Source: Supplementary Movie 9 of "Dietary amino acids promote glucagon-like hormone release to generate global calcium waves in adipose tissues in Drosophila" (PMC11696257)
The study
The authors film calcium activity in the fat body of Drosophila, the fly's equivalent of liver and adipose tissue, in living animals and in culture, and ask what controls its pattern in space and time.

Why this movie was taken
To test whether circulation of the hemolymph (the fly's blood) matters for calcium activity in the fat body. Third-instar larvae expressing the calcium sensor GCaMP5G in the fat body (Lpp>GCaMP5G) were immobilized on a glass slide. Left panel: control. Right panel: with chloroform (+CHCl3), delivered as vapour from a filter paper placed close by and used to stop the heartbeat temporarily. The paper describes imaging before and after chloroform; the two panels look like the same larva, but this is not stated for the movie. Head is at the top, tail at the bottom. Colour shows GCaMP intensity on a linear scale, from dark blue-purple (low) through red-orange to yellow-white (high). The printed clock runs from 00:00 to 20:25, read as min:s, about 5 s per frame. Scale bar 500 µm, from the matching figure.

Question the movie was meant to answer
Where and when does calcium change in the fat body with and without chloroform, and do the two conditions differ?

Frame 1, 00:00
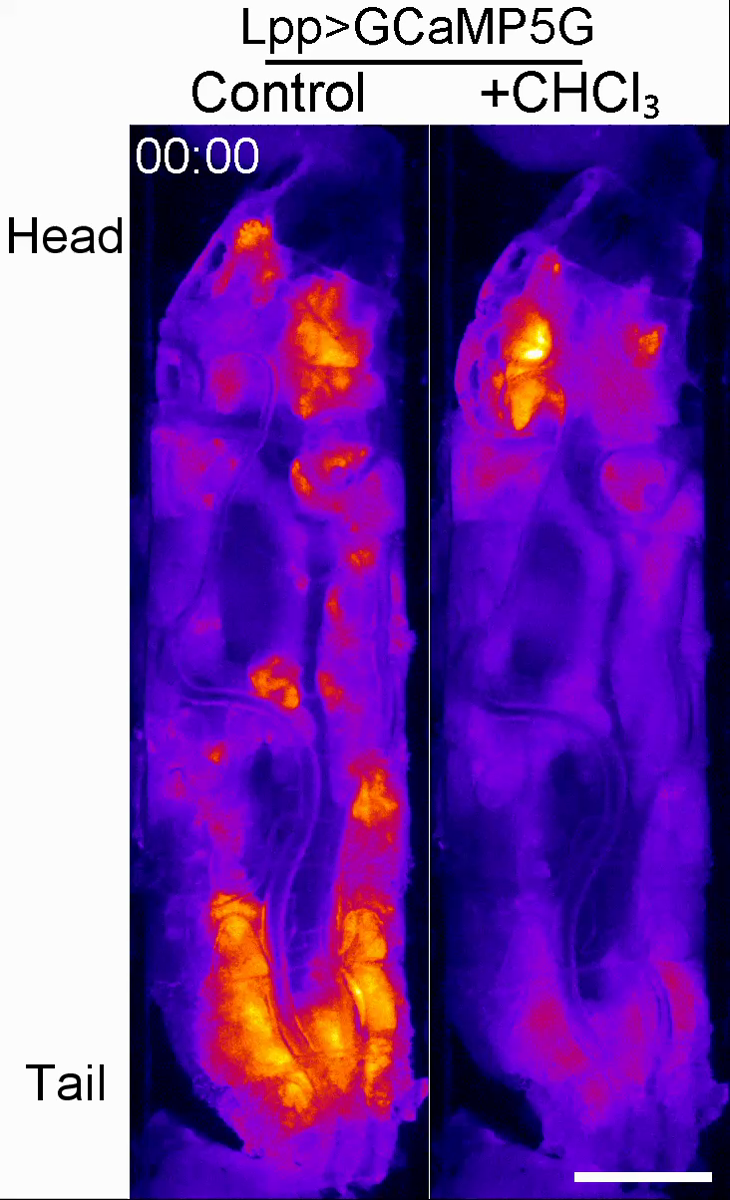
The fat body is a set of thin lobes of large, lipid-storing adipocytes running from head to tail, bathed directly in hemolymph. It senses nutrients, stores fat and glycogen, and secretes lipoproteins and other proteins. The larva's circulation is open: a dorsal tubular heart drives hemolymph mainly toward the head, so it can spread hormones and nutrients among lobes. GCaMP5G reports cytosolic calcium in the adipocytes. In many non-excitable tissues calcium is released from the ER through IP3 receptors, and gap junctions let the signal pass between neighbours. Stopping the heart therefore asks whether calcium activity needs circulating cues or pumping, or can arise and spread within the tissue itself, though chloroform may also affect nerves, muscles and membranes directly.

In the control, calcium is high across the tail lobes on both sides and in a large anterior patch, with smaller active groups between, so activity is regional rather than body-wide. With chloroform, most of the fat body is near baseline and the tail is only weakly raised, yet an anterior lobe on the opposite side is strongly active. Adipocytes can thus still hold high calcium under chloroform. One frame cannot separate travelling waves from steady elevation, and the quiet tail may simply be between events.

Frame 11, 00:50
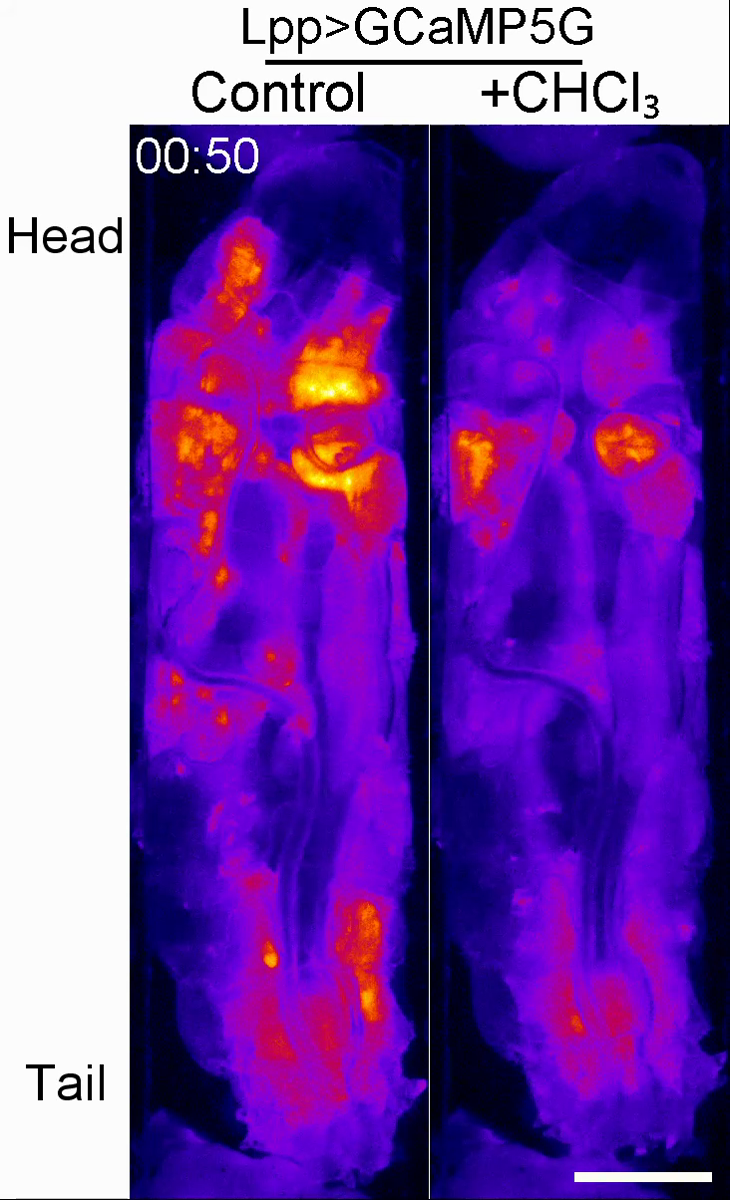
The fat body's calcium activity is transient and mobile, and under chloroform it still passes from one region to the next. In the chloroform panel the anterior lobe that was strongly active fades while the lobe just tailward switches on by 00:10 and dominates by 00:35; a lobe on the opposite side also rises. This head-to-tail handover covers roughly 400 µm in under a minute, near 10 µm/s, well beyond the single body shift of about 100 µm near 00:20. Adjacent adipocytes relaying the signal through gap junctions, with ER calcium release, would fit, but local signals reaching each lobe in turn could also do so.

In the control, the tail lobes decay over tens of seconds, one side ahead of the other, probably as pumps clear cytosolic calcium. Meanwhile the anterior patch persists, the lobe behind it intensifies, and the opposite side activates and extends tailward. The chloroform tail dims, then rises slightly, supporting the idea that it was between events.

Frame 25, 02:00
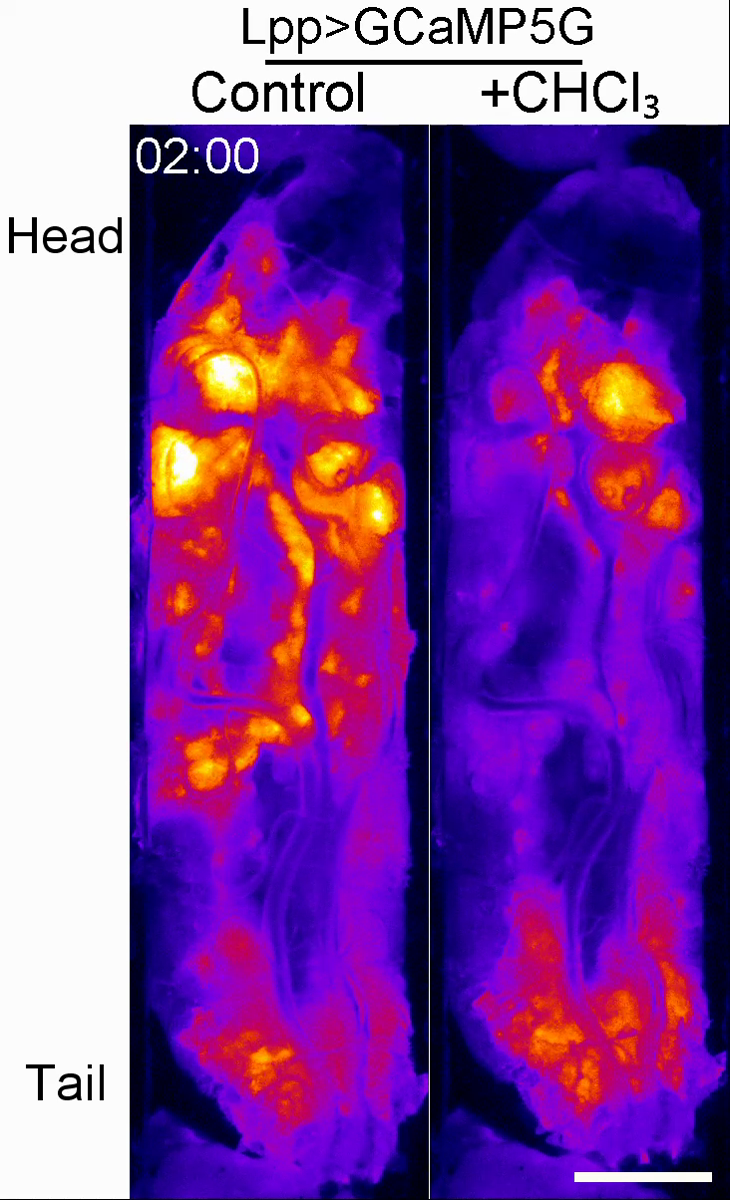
The fat body keeps generating calcium events in both conditions, and the tail lobes appear able to start their own. With chloroform, the tail adipocytes climb from about 01:00 until both sides are active at 02:00, while the mid-body holds only a few small groups of active cells from about 01:50; this confirms that the tail was between events. The control tail nearly empties by 01:25, then reactivates on one side, also without a visible bridge from the anterior.

In the control, anterior activity builds on both sides, then a tailward strip of fat body lights up over several hundred micrometres between 01:35 and 02:00, roughly 20 µm/s. Since the mid-body patch was already active and brightens before the strip is continuous, local starts may join a relay.

Under chloroform, the rounded anterior lobe stays active while its headward neighbour ignites, so spread is not fixed head-to-tail. If the heart is stopped, which these frames do not show, pumping is not needed for such events. The control's wider mid-body recruitment may just be timing.

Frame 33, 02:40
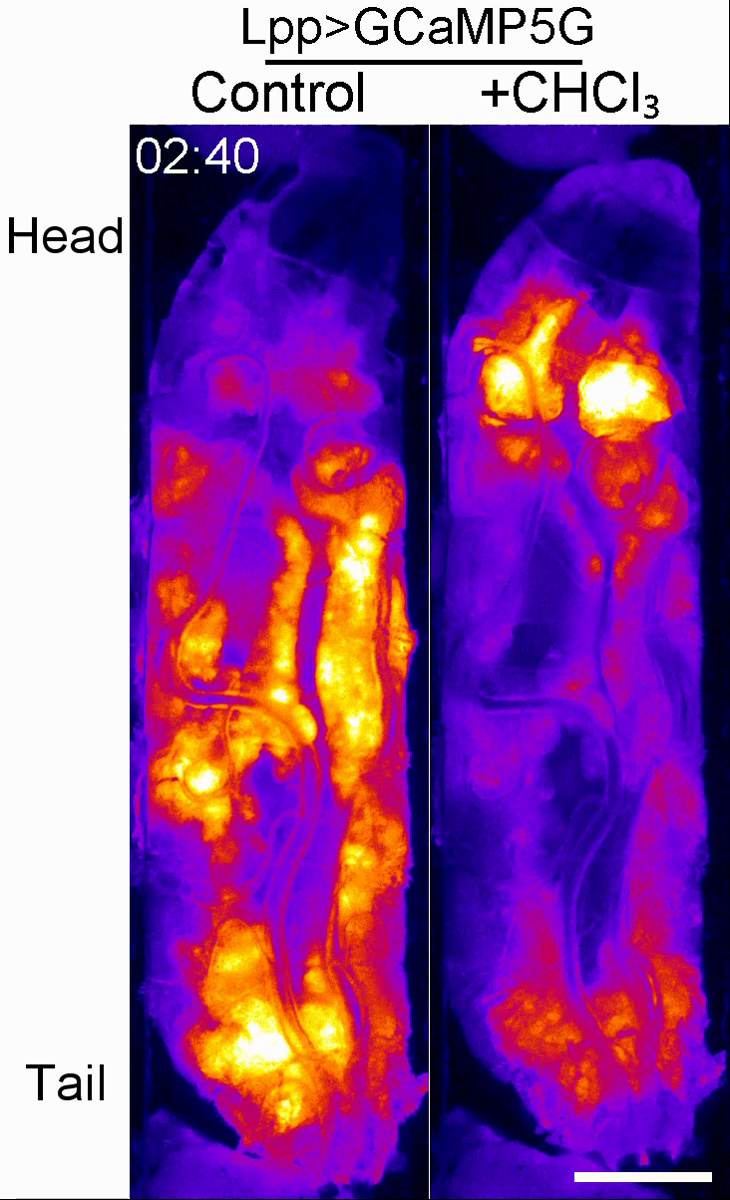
In the control, the fat body runs a calcium episode whose onset and recovery both move tailward. Adipocytes in the most anterior lobes return close to baseline by 02:40 and the lobe just behind is fading, while one lateral mid-body lobe lights up along almost 1 mm. Scattered active groups in that lobe merge between 02:05 and 02:15, too fast for a single front at the earlier 20 µm/s; many local starts probably join up, with gap junctions perhaps linking them. A patch farther tailward appears by 02:20 and then nearly closes the gap, while the tail lobes spread headward from their own focus. Tailward order alone does not rule out circulation, since hemolymph returns tailward through the body cavity.

With chloroform, the anterior lobes on both sides intensify, the second rising mainly from 02:05 to 02:15, while the tail weakens slightly. Sparse groups of adipocytes light in the medial strip and in one lateral lobe behind the rounded one, but they cover less than a tenth of the mid-body area active in the control. Some tailward spread therefore begins, yet most mid-body cells do not join; whether lost flow or chloroform itself limits its spread remains open.

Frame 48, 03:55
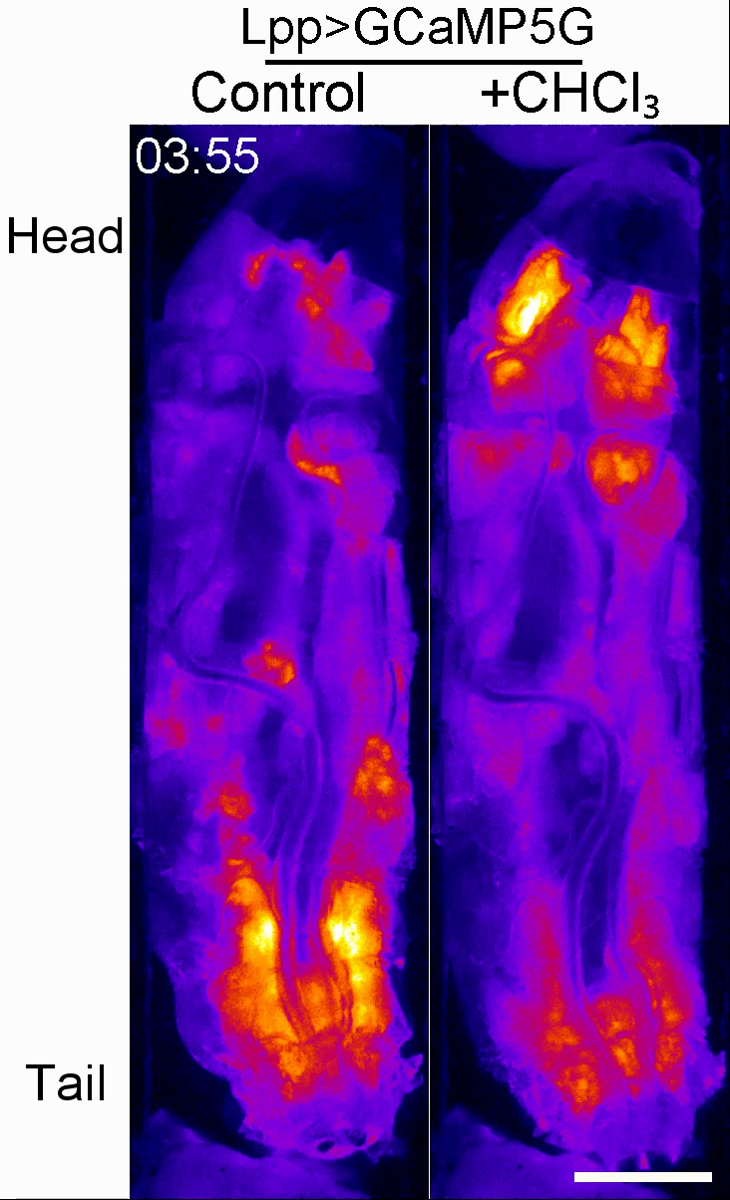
In the control, the fat body completes its episode and starts another. By 03:05 the long lateral lobe has joined the active tail, including tail adipocytes on that side that were only weakly raised at 02:40. Recovery then runs broadly tailward: the mid-body breaks into patches from 03:20 and is mostly near baseline by 03:55, while the tail fades later and the late-recruited side stays high. Meanwhile a small focus in the most anterior fat body appears by 03:30 and activity spans much of that region by 03:55. The region quiet longest fires first, as expected if adipocytes need time to refill ER stores or regain IP3-receptor sensitivity, though a renewed local trigger could do the same.

With chloroform, the sparse mid-body groups appear farther tailward until about 02:55, then die out by about 03:40 without joining up, so tailward spread starts but fails. On one side the anterior event recovers the other way: its rounded lobe fades while a headward lobe stays high, shifting the active zone toward the head tip at roughly 10 µm/s, opposite to the control. The lobe behind stays moderately active and the tail holds a weak plateau. This failure through a full control episode makes mere timing less likely, but does not separate lost flow from direct drug effects.

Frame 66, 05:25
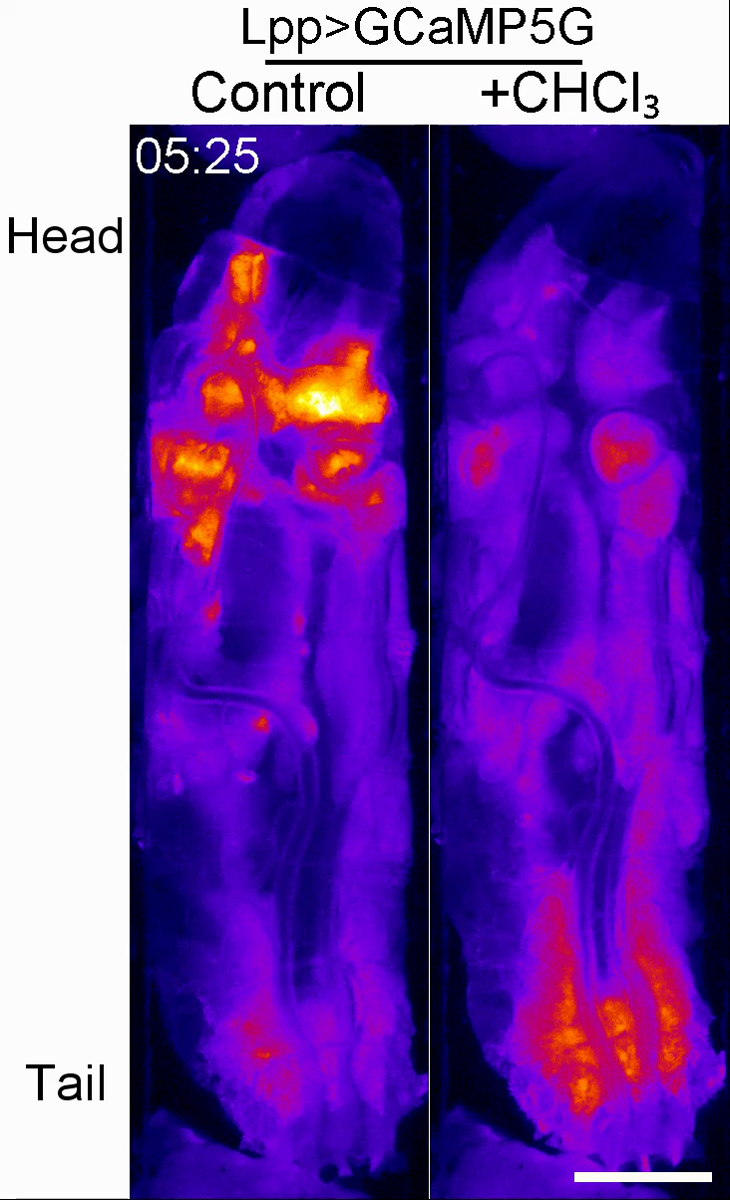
In the control, the fat body has swapped its active end: tail adipocytes recover to near baseline by about 04:55 while the new anterior episode builds. The large anterior lobe brightens from 04:10 and stays high. On the opposite side, scattered groups of adipocytes appear by 04:25 and coalesce into a broad active region reaching tailward by 05:25, again suggesting many local starts that gap junctions may help join. Small foci now dot the mid-body. The late tissue shift looks like a body contraction, so I would not read a front speed from it.

With chloroform, the anterior lobes empty by 04:40; only a brief, weak rise in a lateral lobe and a fading rounded lobe follow. The tail instead holds and slightly strengthens its plateau, without recruiting the mid-body. Persistent release or entry balanced by pumping could sustain it. This larva also barely moves, so chloroform probably suppresses nerve or muscle activity too, another possible reason for the difference besides lost circulation.

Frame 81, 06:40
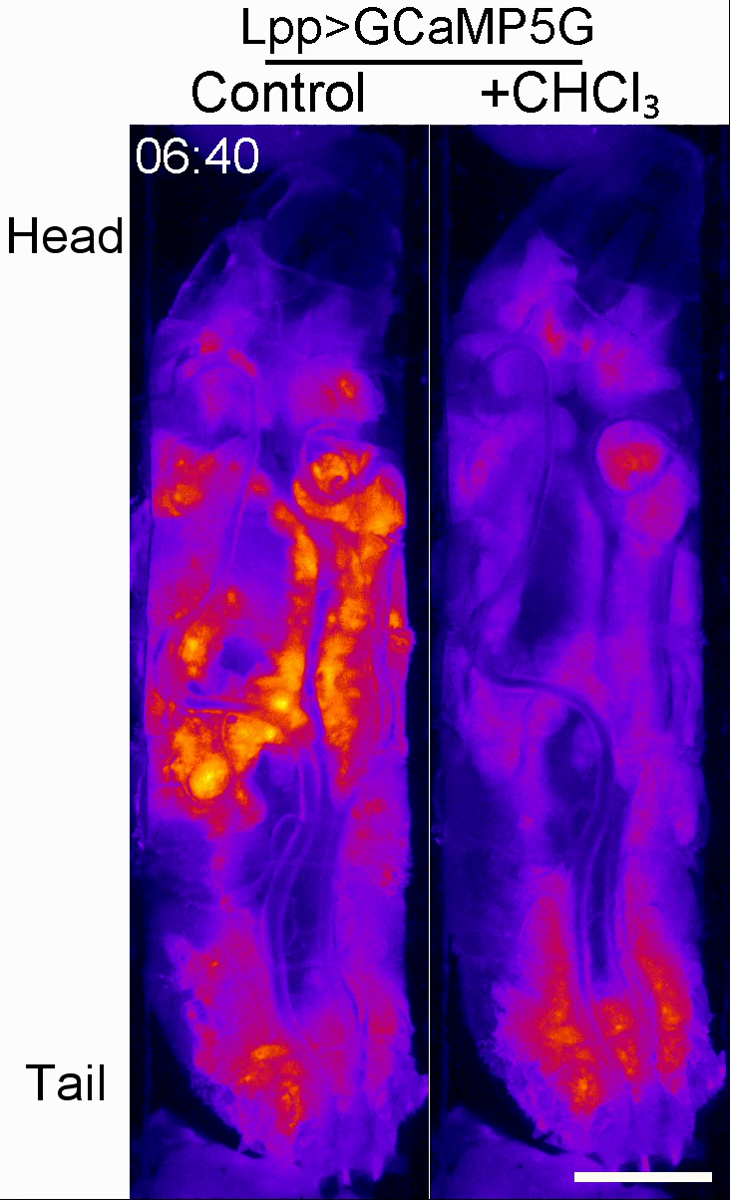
In the control, the fat body repeats its tailward episode about four minutes after the last, favouring a recurring pattern over chance timing. Activity extends down one lateral lobe from 05:40 to 06:00, at roughly 20-25 µm/s, while small groups of adipocytes ahead of the main region brighten and merge with it. The medial strip and opposite lateral lobe follow, mainly from 06:15 to 06:40. The two sides therefore do not fire together, as one shared pulse of hemolymph signal might predict, although local sensitivity could differ. Anterior adipocytes recover from about 06:00, as the mid-body is recruited. Tail adipocytes rise again by 06:30, before the gap closes, so a local start or an unseen link remains possible.

With chloroform, the tail holds a slightly weaker plateau and the mid-body stays quiet. A small most-anterior patch rises modestly, while the lateral lobe fades. The rounded lobe I called fading instead persists, suggesting sustained elevation without spread.

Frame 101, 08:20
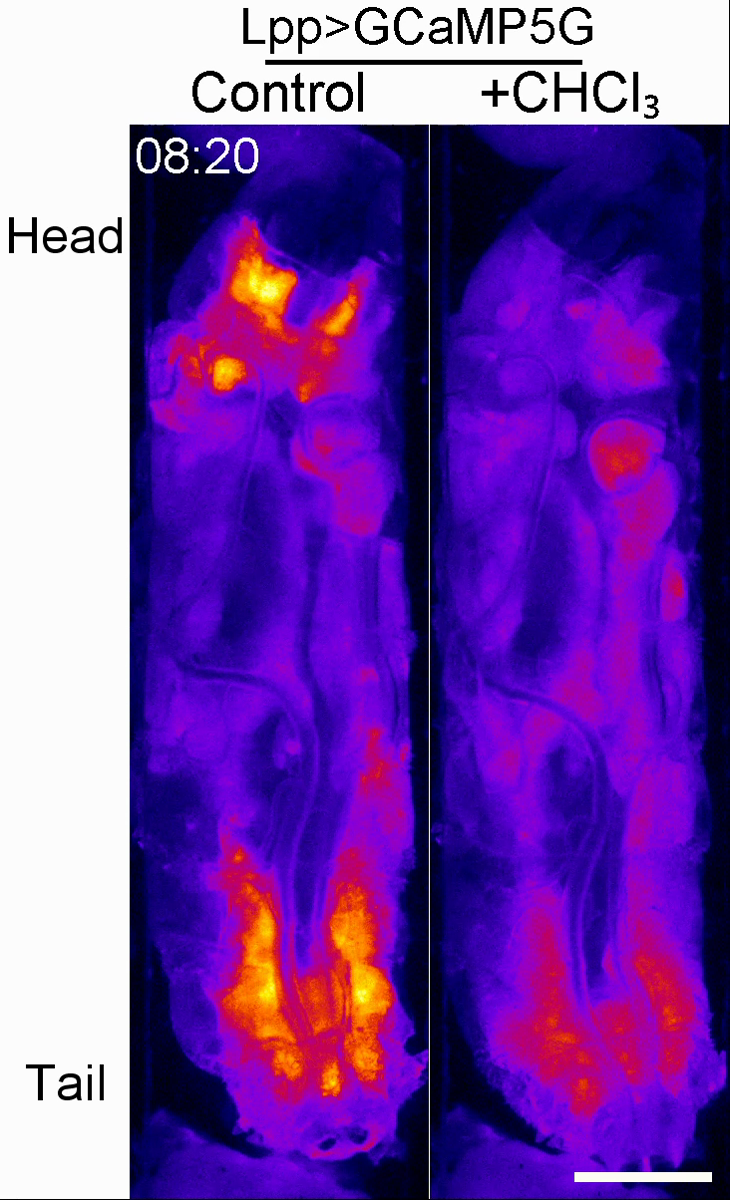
In the control, the fat body finishes a second tailward episode and restarts at the head. The tail focus expands from 06:55, crosses the midline and extends headward, while activity in one lateral lobe advances tailward at about 20 µm/s; they meet around 07:30. The tail was broadly active before this, supporting a local start. Neither front re-excites adipocytes behind the meeting point, as expected of a refractory tissue. Body movement may exaggerate the tail's peak brightness.

Mid-body adipocytes recover broadly head-first by 08:05, when separate anterior foci ignite; by 08:20 they have grown into activity on both sides, about four and a half minutes after the previous anterior start. The tail is still active then, so restarting does not require the whole fat body to recover, only perhaps the anterior cells.

With chloroform, the tail plateau and rounded lobe persist. A modest anterior rise and a small lateral focus appear without spreading, so excitable patches remain but rarely recruit neighbours.

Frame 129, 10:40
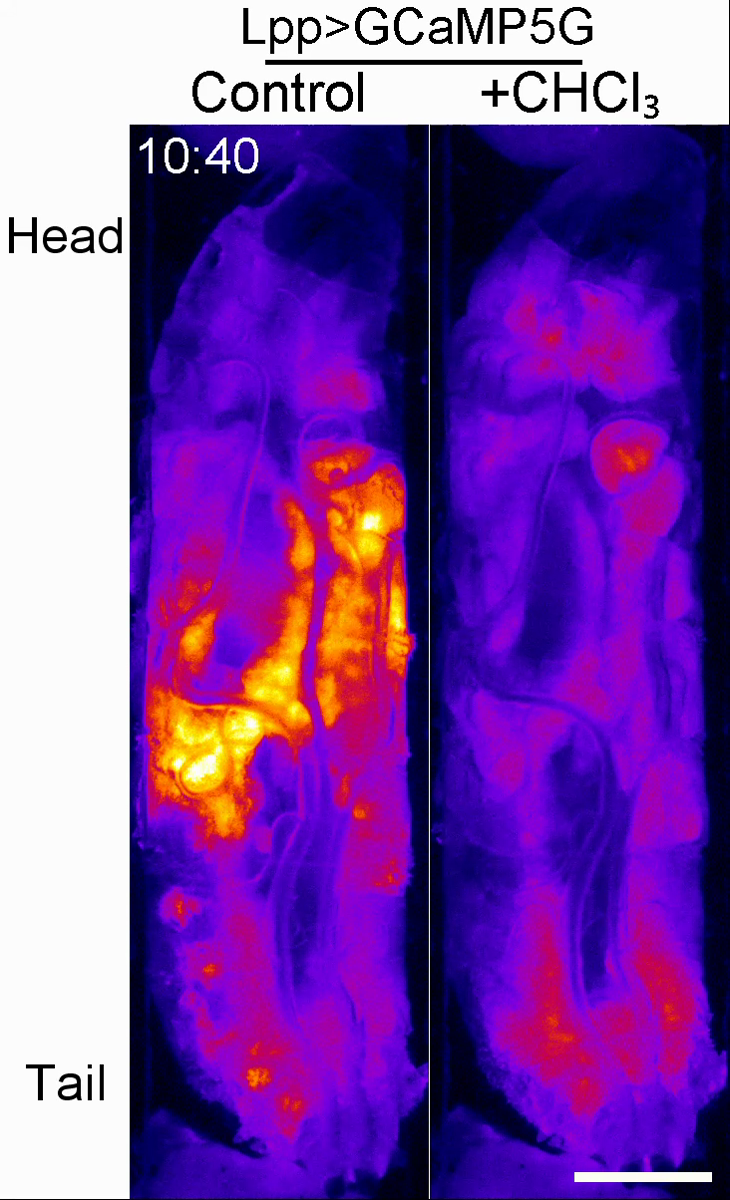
In the control, the fat body sends a third tailward episode about four minutes after the second, while the tail returns to near baseline by 09:30. Anterior activity strengthens until about 09:05, then one lateral side leads at roughly 15 µm/s. Its anterior adipocytes are largely quiet by 09:55, so a band of high calcium moves with recovery behind it. The opposite rounded lobes peak later, and their medial and lateral extensions follow between 09:55 and 10:40. Each side therefore runs on its own timing, more like relay within lobes than one body-wide pulse. The leading front slows after 10:15, perhaps where cells are less excitable or coupling is weaker. Scattered tail foci nevertheless ignite ahead by 10:40, again suggesting local starts.

With chloroform, the lateral focus fades, and weak anterior patches fade and reappear without spreading. The rounded lobe and tail barely change, unlike the control's rise and recovery. Probably both triggering and clearance are altered, but lost flow and direct drug effects remain inseparable.

